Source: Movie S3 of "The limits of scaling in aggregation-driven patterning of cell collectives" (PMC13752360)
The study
The authors dissociate presomitic mesoderm (PSM) tissue from E9.5–E10.5 mouse embryos, culture the cells on fibronectin-coated areas of defined size, and use imaging, drugs and modelling to study how expression of the posterior marker Brachyury (T) becomes organised in space.

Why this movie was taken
It is the second half of a drug washout experiment. Cells were first kept for about 6 h in JLY (Jasplakinolide, Latrunculin A and Y-27632), a mix chosen to block actin dynamics and suppress cell movement; the medium was then replaced. This movie starts shortly after washout. Blue: T reporter. Gray: H2B-mCherry, constitutive, marking nuclei. Single panel, one confocal z-slice (3 of 13), one well. One frame every 5 min; the printed clock gives minutes after tissue dissociation, from 340 to 995 min. Scale bar 100 µm. The disk diameter is not given for this well; similar time-lapses used about 450 µm.

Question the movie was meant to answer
After JLY is removed, what happens over time to the cells' movement and to the distribution of cells and T reporter signal, if anything?

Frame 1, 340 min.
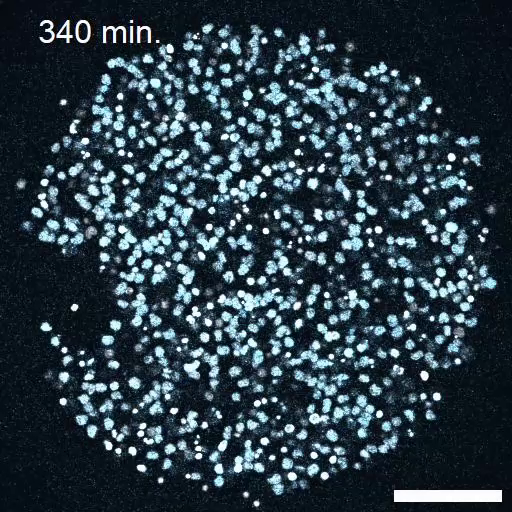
Presomitic mesoderm cells from the mouse tailbud region have been separated and reseeded on a fibronectin disk, so any pattern they form must be built from a scrambled start. In the embryo, these mesenchymal cells move while Wnt and FGF signalling sustains Brachyury (T) posteriorly, and T falls as cells mature anteriorly. On fibronectin, crawling requires integrin adhesion, actin turnover and myosin contraction. JLY blocks the last two: jasplakinolide stabilises filaments, latrunculin sequesters monomers and Y-27632 inhibits ROCK. Washout therefore asks whether restored motility lets T-expressing cells become spatially organised, or whether their positions and T levels stay as they were.

Shortly after washout, the cells are still dispersed over a disk roughly 430 µm wide, as single nuclei and small clumps separated by gaps. A bare notch at one edge remains unfilled, as expected if cells have barely moved, though one frame cannot show movement. T reporter accompanies most H2B-mCherry nuclei from centre to rim, with no clear T-rich domain, so T expression has persisted without visible large-scale order. Scattered small, very bright H2B nuclei with little apparent T are probably condensed, dying cells, plausibly from dissociation or drug stress; some could be mitotic.

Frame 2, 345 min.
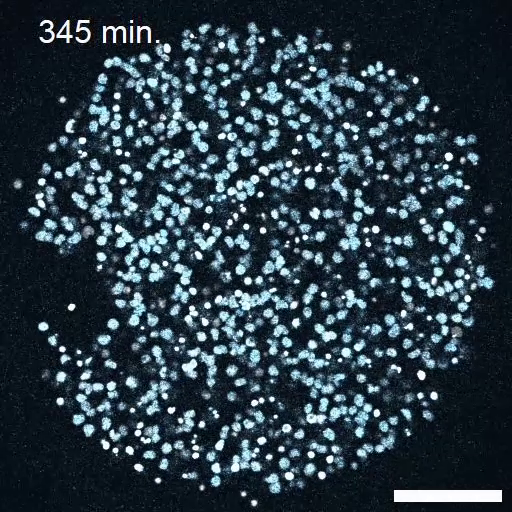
The cells have not visibly resumed crawling in these five minutes. Neighbouring nuclei keep the same arrangement, down to small chains and clumps, and the notch is still empty. The whole field shifts together by about 2-3 µm, including the condensed nuclei and stray cells outside the disk, so this is stage drift rather than migration.

A lag is plausible. In other cells, latrunculin and Y-27632 wash out fairly quickly, whereas jasplakinolide binds filaments tightly and leaves slowly. Filaments it has locked probably have to be dismantled before monomers can feed new protrusions. However, even freely moving mesenchymal cells might travel only a few micrometres in this time, so this interval cannot show whether the block persists.

T reporter remains spread across the disk, as expected when neither cell positions nor a reporter protein pool would change much within minutes. The small, bright H2B nuclei also stay compact, with no clear divisions among them.

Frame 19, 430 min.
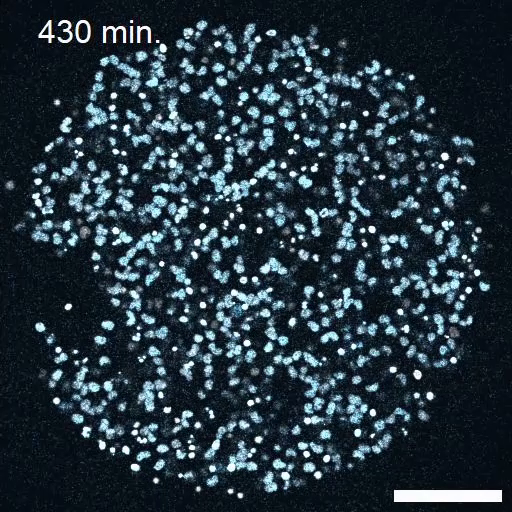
Most cells are still held in place, well over an hour after washout. Once a field-wide drift of a few micrometres is discounted, T-positive nuclei end about 1.5-2 µm from where they started, and only about one in twenty has gone farther than 5 µm. That is no more than cells moved over an equal time in the authors' film of this well under JLY, so sustained crawling has not returned. A few exceptions show: right of the disk centre, several nuclei become oval and neighbours draw into a short bent chain.

Probably, actin turnover and contraction have not yet recovered enough for cells to travel. Residual jasplakinolide is one candidate; slow rebuilding of adhesions to fibronectin is another, and actin is not visible here. The small condensed nuclei shift even less, but they did so under the drug too, so this contrast fits dead or dying cells without showing that the others have begun to crawl.

The disk outline and empty notch persist. T reporter still has no clear regional pattern, as expected of cells that keep their neighbours.

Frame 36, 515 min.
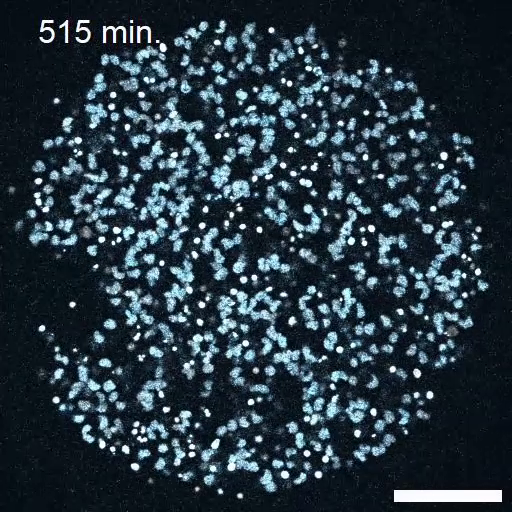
The cells are only starting to move again, late in this interval, and a minority gather into small groups. Until about 490-500 min T-positive nuclei shift no more than under JLY, roughly 1 µm in 30 min; then displacement begins to climb. Over the whole 85 minutes most end within 2 µm of their start and about one in seventeen has gone beyond 5 µm. The movers make visible groups: right of the disk centre, a short bent chain becomes a hook-shaped arc, and a nearby row packs into a thicker strand and clump. The condensed nuclei among them hold position.

The lag is thus more than two and a half hours after washout. Recovering protrusion and contraction probably let cells touch, adhere and pull together, plausibly through cadherins, which are not imaged. Nuclei curved around a dark space may enclose shared cell bodies or the beginnings of polarised contacts; one optical slice cannot distinguish these. Many nuclei also look broader, consistent with spreading or a change in height.

This is short-range aggregation, without disk-wide flow: the outline and notch persist. T reporter still marks groups throughout the disk, without visible T-high and T-low regions.

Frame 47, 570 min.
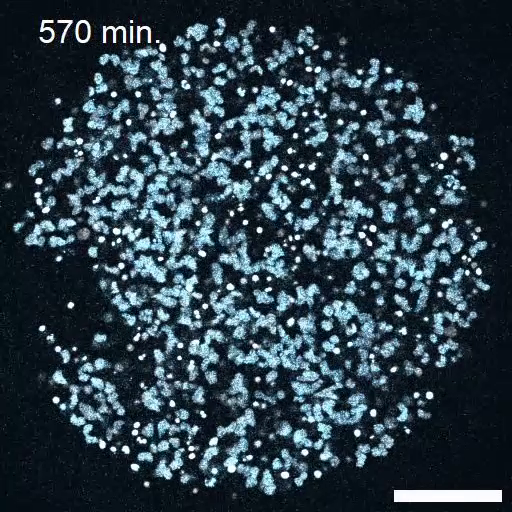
The cells are now remodelling their groups as well as building them. Small T-positive clusters join into thicker, branching strands and broad patches, especially in the centre and lower half, where gaps narrow. Change quickens toward the end of the interval: the hook-shaped arc right of centre persists for most of it, then loses its form, while a nearby chain becomes a broad clump. This weakens the idea that such arcs were stable, polarised rosettes; they look more like passing stages of aggregation.

Recovered actin turnover and contractility probably let cells exchange neighbours and pull clusters together. The fuller appearance could reflect cells spreading or entering this optical slice; 55 minutes is too short for proliferation to explain much of it. Condensed nuclei still largely keep their positions, supporting active movement by the others.

The disk edge shifts only locally and the notch remains largely empty. T reporter still marks groups throughout, so the cells are forming a connected network without visible T-high and T-low domains.

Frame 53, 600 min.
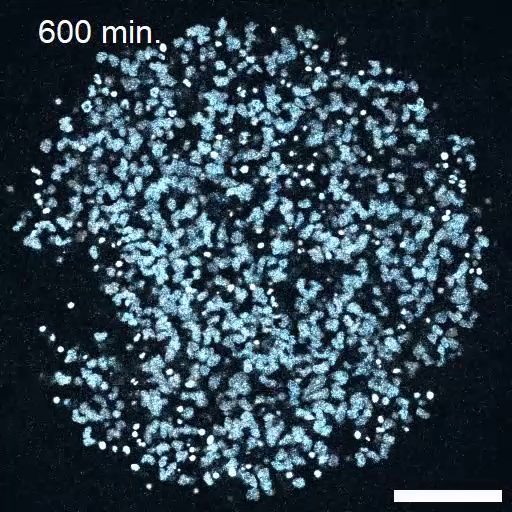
The cells have moved from gathering into groups to exchanging neighbours across most of the disk. A horseshoe of T-positive cells in the lower half holds for about 10 minutes, then breaks up and is no longer recognisable at 600 min. Elsewhere large gaps are crossed by cells, so separate clumps give way to a finer, more even mesh. Contacts made earlier are therefore loose, as expected of mesenchymal cells with recovered protrusion and contraction; exit from this optical slice may contribute.

Condensed nuclei now behave differently by place. Those around the sparsely populated notch and outer rim stay put, but several near the centre shift or vanish from the slice. Living neighbours are probably pushing, dragging or engulfing them, so central ones are no longer safe landmarks.

The movement has no clear shared direction: the outline and notch barely change. T reporter remains spread across the disk, so vigorous local mixing has not yet produced T-high and T-low regions.

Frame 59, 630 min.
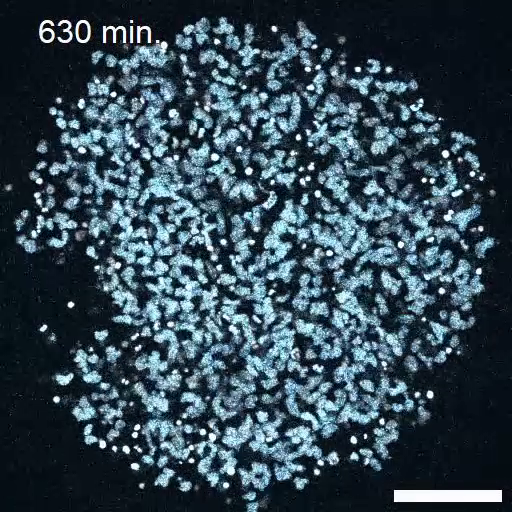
The cells keep exchanging neighbours, and the result is now a more even sheet-like network rather than larger clumps. A wide gap right of the disk centre, holding only a small T-positive cluster at 600 min, is crossed by cells within about 10-15 minutes and stays filled. Small rings and arcs elsewhere loosen and re-form with different shapes. Cells probably protrude into free space and release old contacts, though cells entering this optical slice could also help fill it.

Near the centre, a thin, curved, H2B-bright body appears in the last 10 minutes. It may be a nucleus squeezed between neighbours or dying material being dragged or engulfed. A few paired short bright bars in the upper left interior resemble separating chromosomes, so some cells may be dividing, but too few to explain the filling.

The notch stays nearly empty and its stray condensed nuclei remain in place, so rearrangement is still mainly internal. T-positive and dimmer nuclei remain intermingled: mixing has not yet sorted them into domains.

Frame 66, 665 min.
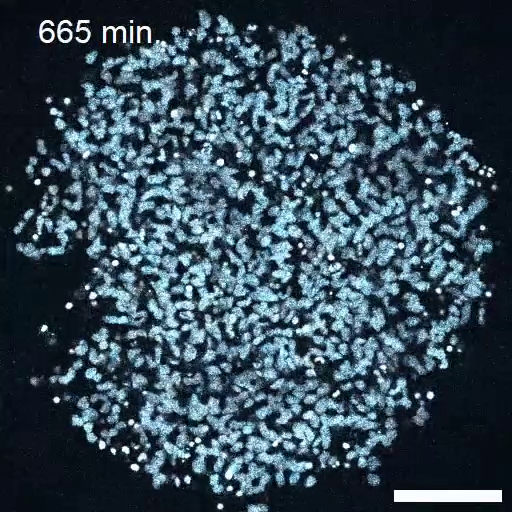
The cells are spreading out and spacing themselves within a denser sheet. Through the interior and lower half, thick T-positive clumps and arcs resolve into smaller, more separate nuclei, many oval and lying side by side in short rows. Rearrangement is continuous, so few groupings can be followed for more than two or three frames. Probably, recovered contractility and protrusion are shifting the balance from pulling into clumps toward crawling on fibronectin and sliding past neighbours; rising density or cells settling into this optical slice could also narrow the gaps.

Bright condensed nuclei become sparser in the interior yet keep their places at the lower rim and in the notch, consistent with living cells displacing or clearing dead ones. A few paired bright bars again suggest occasional division.

The cells bordering the notch advance only slightly, so it remains open. T reporter varies from nucleus to nucleus, with slightly dimmer patches but no lasting T-high or T-low domain: motility has returned well before any visible T pattern.

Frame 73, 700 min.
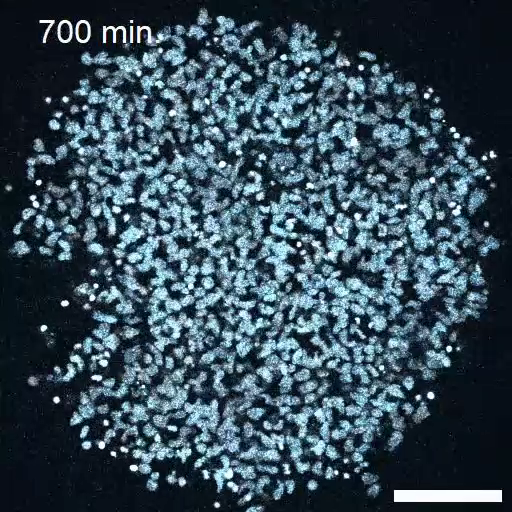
The cells keep crawling and exchanging neighbours, now within a nearly continuous sheet. Long rows and curved strands of T-positive nuclei in the upper right interior break into shorter groups, and nuclei become more evenly spaced. In the lower right interior, cells cross a gap bordered by a straight row within about 10-15 minutes, while other small gaps open and close. Probably, cells protrude into free fibronectin and then let go of neighbours, so motion evens out density rather than building lasting clumps. One pair of parallel bright H2B bars at 680 min suggests anaphase, but division is too rare to drive this.

At the notch, cells on the lower lip string out along the edge and the row on the upper lip loosens, yet the space stays mostly open.

T reporter remains widespread. A small patch in the upper right, dimmer in T relative to H2B, stays recognisable across the interval, so I would soften my earlier "no lasting" domain. It could be an early T-low group or a chance cluster.

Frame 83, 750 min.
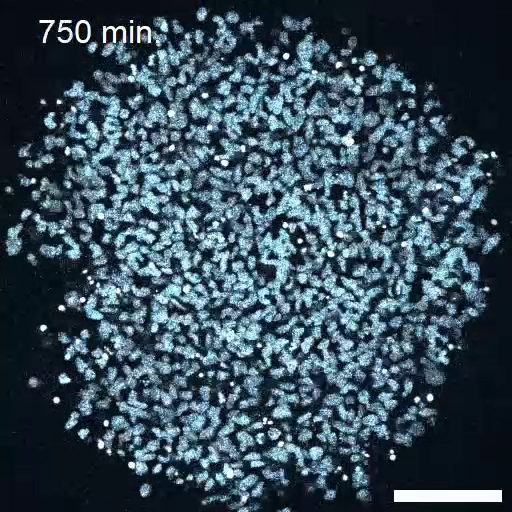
The cells keep crawling and swapping neighbours, and this now reshapes the edge of the sheet by the notch. The T-positive string along its lower lip breaks into separate cells and small groups, while the dark lane behind it is gradually crossed and filled. The outer notch stays mostly empty, so this looks like local spreading into free fibronectin rather than a collective advance; uneven coating there could also limit entry.

Inside the disk, small gaps still open and close, and near the centre a compact T-positive group is left bordered by new gaps. Cells probably still pull on neighbours as well as spread. Tiny H2B-bright fragments appear and shift among living nuclei, consistent with dying cells breaking up and being moved or engulfed.

The T-dim patch noted in the upper right is no longer distinct, which favours a chance cluster. Nuclei toward the lower left look slightly dimmer in T than central ones, but the difference is weak and intermingled, so no clear domain has formed.

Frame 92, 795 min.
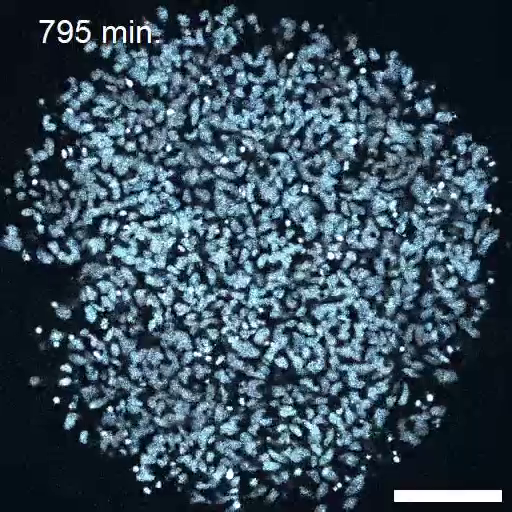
The cells keep crawling and exchanging neighbours, and T is beginning to look patchy among them. Cells cross part of the gaps around the compact central T-positive group and the group changes shape, thinning into a T-bright strand that still borders a gap at 795 min. In the lower interior, small openings form and close within 10-20 minutes, and more nuclei become elongated, as expected of cells squeezing past one another.

Small groups of T-dim nuclei with clear H2B now stand out in the upper right interior and toward the lower left, intermixed with brighter ones. The upper right group is recognisable through much of the interval, so I dismissed that patch too quickly, though these may be different cells. About half of the outermost nuclei are also low in T relative to H2B, against about a quarter of those deep in the disk, so the interior is now somewhat T-richer than the rim. Local T loss and gathering of already T-low cells could both produce this; changes in depth usually dim H2B too. No sharp domains are evident.

Broad, T-dim nuclei now line the lower lip of the notch, whose outer part stays empty. A few paired H2B-bright bodies could be divisions or fragments.

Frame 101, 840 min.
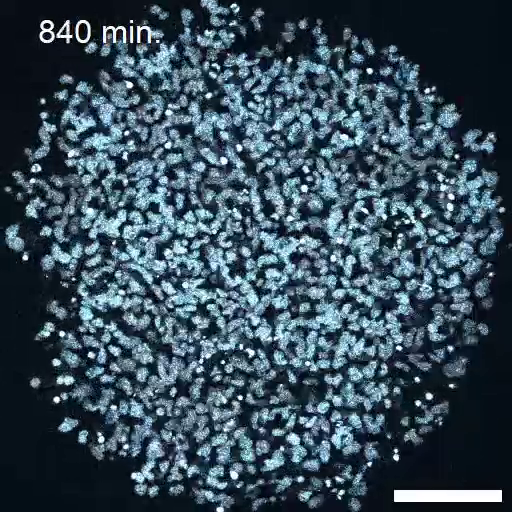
The cells are spreading outward on several sides, and the outermost ones are losing T relative to the interior. The notch keeps filling from both lips and from behind, from a little under to a little over half occupied, leaving a shallow dent with scattered cells; this continues a steady advance rather than a sudden closure. The fibronectin there was therefore at least partly usable, which weakens my suggestion that uneven coating kept cells out. Cells also step past the original outline elsewhere, notably at the upper edge. Probably, crawling cells disperse from the crowded sheet into free space, since no coordinated flow is evident.

Inside, neighbour exchange continues. An opening in the lower interior widens around 820-830 min, holding faint nuclei, then partly refills. Fine, speckled fragments appear near the right side from about 820 min, probably dying cells breaking up.

About 60% of rim nuclei are now low in T for their H2B, against about a third inside, and neighbours resemble each other in T more than before. The T-dim patch in the upper right persists, and lower-left nuclei also remain dim. Space at the edge may favour T loss, or T-low cells may move outward. T-positive cells still intermingle inside, and no sharp boundary has formed.

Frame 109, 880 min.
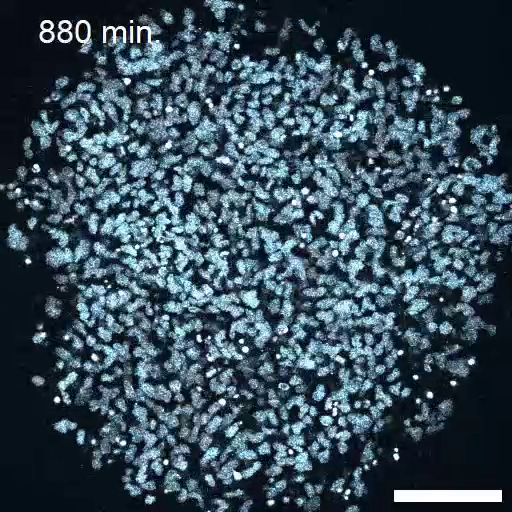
The cells keep exchanging neighbours, and the sheet spreads farther beyond its old edge. At the right rim, a T-positive group pushes outward over about 15-20 minutes and stays there; just above it, neighbours form a small ring by about 860 min that is still recognisable at 880 min. The outline also moves out by several micrometres along the upper, upper-right and lower edges, where single cells and small groups separate from the sheet. This is uneven local crawling, probably loosening of a crowded edge, but it is not confined to one site.

The lower-interior opening lasts until about 865 min, then nuclei partly occupy it, by moving in or by entering this slice. Near it, speckled H2B fragments give way to fewer, compact bright bodies by 880 min; the earlier speckled site on the right also loses its fine fragments. Dying cells are probably breaking up, with neighbours perhaps engulfing the debris.

The T-dim patch in the upper right is smaller and more interrupted, while dim nuclei remain in the lower interior. The outermost cells, clearest at the left rim, stay dimmer in T than the interior. T therefore differs between edge and interior as well as locally, without sharp domains.

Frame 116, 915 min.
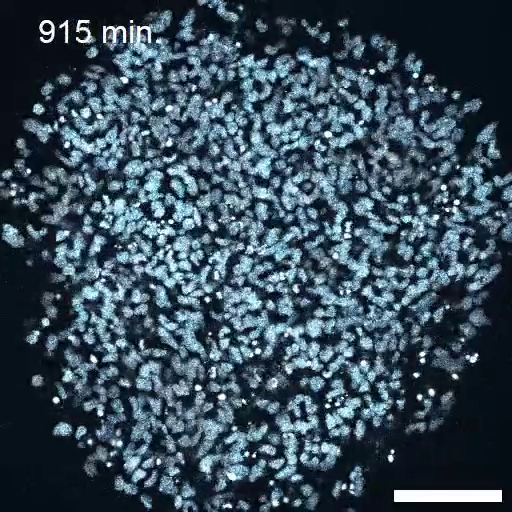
The cells still make and break contacts within minutes, while T differences are becoming more regional. Nearer the lower rim, cells close into a ring that lasts until 915 min, and a second ring appears beside it late on. Given how earlier arcs and rings behaved, these are more likely transient adhesions than stable rosettes. The small ring at the right rim lasts to about 905 min, then narrows into a wedge, and the group below it loosens. The outline now gains little further ground.

The broadest T difference is between edge and interior: about two thirds of rim nuclei are low in T for their H2B, against about a third deep in the disk. Within the disk, T-dim nuclei with clear H2B form a looser but recognisable territory in the lower-left interior, and the upper-right patch is distinct again, next to T-brighter groups. Local T loss, sorting of T-low cells or both could explain this; total signal also varies with depth. Borders remain mixed, and no single T-high pole is visible.

The speckled H2B cluster near the lower right persists, so this debris is not cleared within 35 minutes.

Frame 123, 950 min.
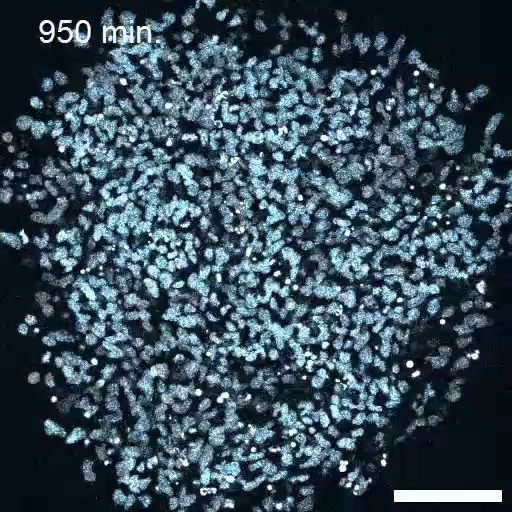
The cells keep mixing locally, yet the T-dim territories outlast the contacts within them. Near the lower rim, the first ring opens within about 5-10 minutes and the second loosens over the next 10-30 minutes. Neither was a stable rosette; cells probably make weak adhesions and crawl apart again.

In the upper right, T-dim nuclei with clear H2B form a broader, steadier patch beside a compact T-positive group. Others persist in the lower-left interior, at the left rim and among the sparse cells by the notch. At the lower right, a cell-poor lane now separates the T-brighter sheet edge from a few scattered, broad, T-dim cells outside it. Most of the outermost cells are thus T-low around a T-richer, mottled interior. Persistence despite neighbour exchange suggests that T-low cells stay together, that local signals keep T low, or both; individual cells cannot be tracked well enough to choose. No single T-high pole appears.

The lower-interior opening remains, with only faint nuclei, so some cells there probably lie outside this slice. The nearby speckled H2B debris shifts and thins but is not fully cleared.

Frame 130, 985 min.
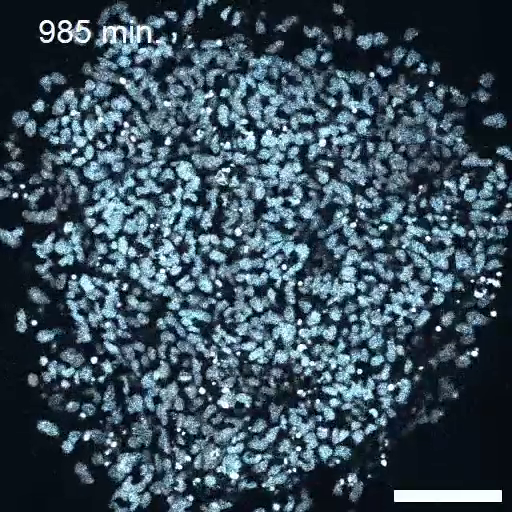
The cells are still motile and making short-lived contacts, while T stays unevenly distributed on a larger scale. Near the lower rim, T-positive cells close a clear ring by 955 min, then open it by about 970-975 min and merge into the sheet. The lower-interior opening narrows as nuclei, many T-dim, appear in it by crawling in or entering this slice. Near the centre, a newer T-positive loop lasts about 15 minutes beside a growing gap.

The T-dim upper-right patch remains recognisable though its border shifts, and lower-interior and notch-side nuclei also stay dim in T. T-positive cells still occupy much of the centre without forming a single pole. Motility has therefore recovered alongside regional T differences, but whether sorting or local T regulation maintains them remains unresolved.

Condensed bodies beside the notch, long stationary, shift or disappear late, perhaps pushed by arriving cells. At the right rim, bright H2B bodies multiply into a cluster, consistent with dying cells fragmenting.

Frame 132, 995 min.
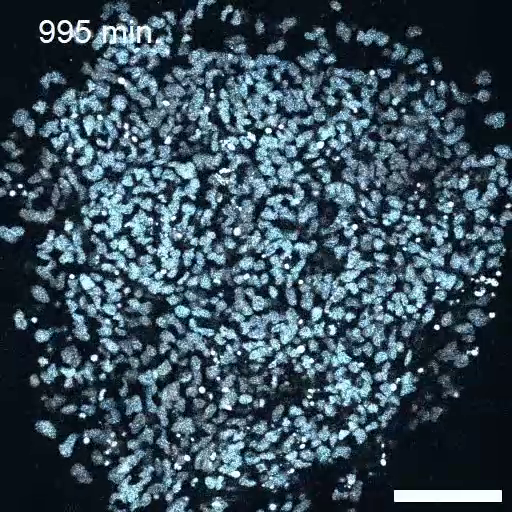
The cells end the movie still motile, swapping contacts within minutes. The central T-positive loop loosens by 995 min as a gap widens just above it, and in the right interior several T-positive nuclei close into a small ring, probably another passing adhesion. The fragmented H2B bodies at the right rim spread slightly but are not cleared.

The T-dim upper-right patch persists, as do dim nuclei in the lower-left interior. Around much of the rim, sparse cells outside the dense sheet are low in T for their H2B, clearest at the left and beyond the cell-poor lane at the lower right; the rim beside the right-hand T-positive group is brighter. Ten minutes is too short for new patterning, so this confirms the existing state.

Over the movie, motility recovered first, then T-low cells came to dominate the edge and a few interior patches, around a mottled T-positive interior without a single T-high pole. That order fits movement helping organise T, but T-low cells could also have arisen with time alone. Without cell tracks or cells kept in JLY, this movie cannot separate sorting from local T regulation.

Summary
Presomitic mesoderm cells crawl using actin turnover, myosin contraction and integrin adhesion, while Wnt and FGF signals are known to sustain T. At 340 min, shortly after washout, cells sat as singles and small clumps, with T reporter in most nuclei and a bare notch. Until about 490-500 min nearly all stayed as still as under JLY. Movement then climbed: about 2% of T-positive nuclei moved more than 5 µm in 30 min before 500 min, about 11% from 515 min and about 37% from 600 min. Cells first gathered into clumps, arcs and strands (by 515-570 min), then exchanged neighbours, giving a nearly continuous sheet by 700 min. From about 640 min they advanced steadily into the notch, a little over half filled by 840 min, and beyond the original outline, faster after about 800 min. T relative to H2B rose slightly inside the disk to about 640 min, then fell back, while rim cells lost T, most clearly after 800 min. By 995 min a mottled T-positive interior with T-dim patches lay inside a largely T-low edge, without a single T-high pole. Rings and loops mostly opened within minutes. Division, settling and flattening may all have helped fill the sheet.

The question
The movie answers this partly. Movement recovers after washout, but only after a lag of roughly two and a half to three hours: cells barely move to about 500 min, clump by 570 min, exchange neighbours vigorously from 600 min and spread outward to 995 min. T order follows. The similarity of neighbouring nuclei in T relative to H2B stays near 0.1 under JLY and to 520 min, then rises to about 0.15 at 580-700 min and about 0.3 at 880-940 min (shuffled cells give about 0). T is widespread at 340 and 570 min, patchy from about 795 min, and lowest at the rim, in the upper right and in the lower left at the end. In the authors' untreated movie, T domains are already plain by 645 min, so order here looks later and weaker, although disk and slice differ. In earlier re-aggregates of mouse presomitic mesoderm, T-high centres formed with both sorting and self-organisation (PMC4752819). The order of events fits movement helping organise T, but one well without tracks or continued JLY cannot separate cell sorting, local T loss and elapsed time.

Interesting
1. Movement returns late, and cells aggregate before they disperse (about 500-600 min). Contractility and cell adhesion may return before effective crawling, perhaps because jasplakinolide leaves slowly. The lag and sequence are clear; the cause is a guess. Wash out each drug separately while imaging F-actin, myosin and cadherin.

2. T falls most in the outermost cells as the sheet spreads; by 930-995 min a cell-poor lane at the lower right separates T-dim outer cells from a T-bright sheet edge. Free space may favour T loss, or less cohesive, maturing cells may leave the sheet. The rim-interior difference is measurable; its cause, and any effect of depth, is uncertain. Use full z-stacks, track cells with T/H2B ratios, stain cadherins and maturation markers such as Tbx6, and perturb adhesion.

3. Condensed H2B-bright nuclei stay put early, then shift, disappear or fragment once living cells crowd them. Mesoderm cells may push or engulf dying neighbours. Displacement is likely; engulfment is uncertain. Combine membrane labels, caspase and phagosome-acidification reporters with phagocytosis inhibition.

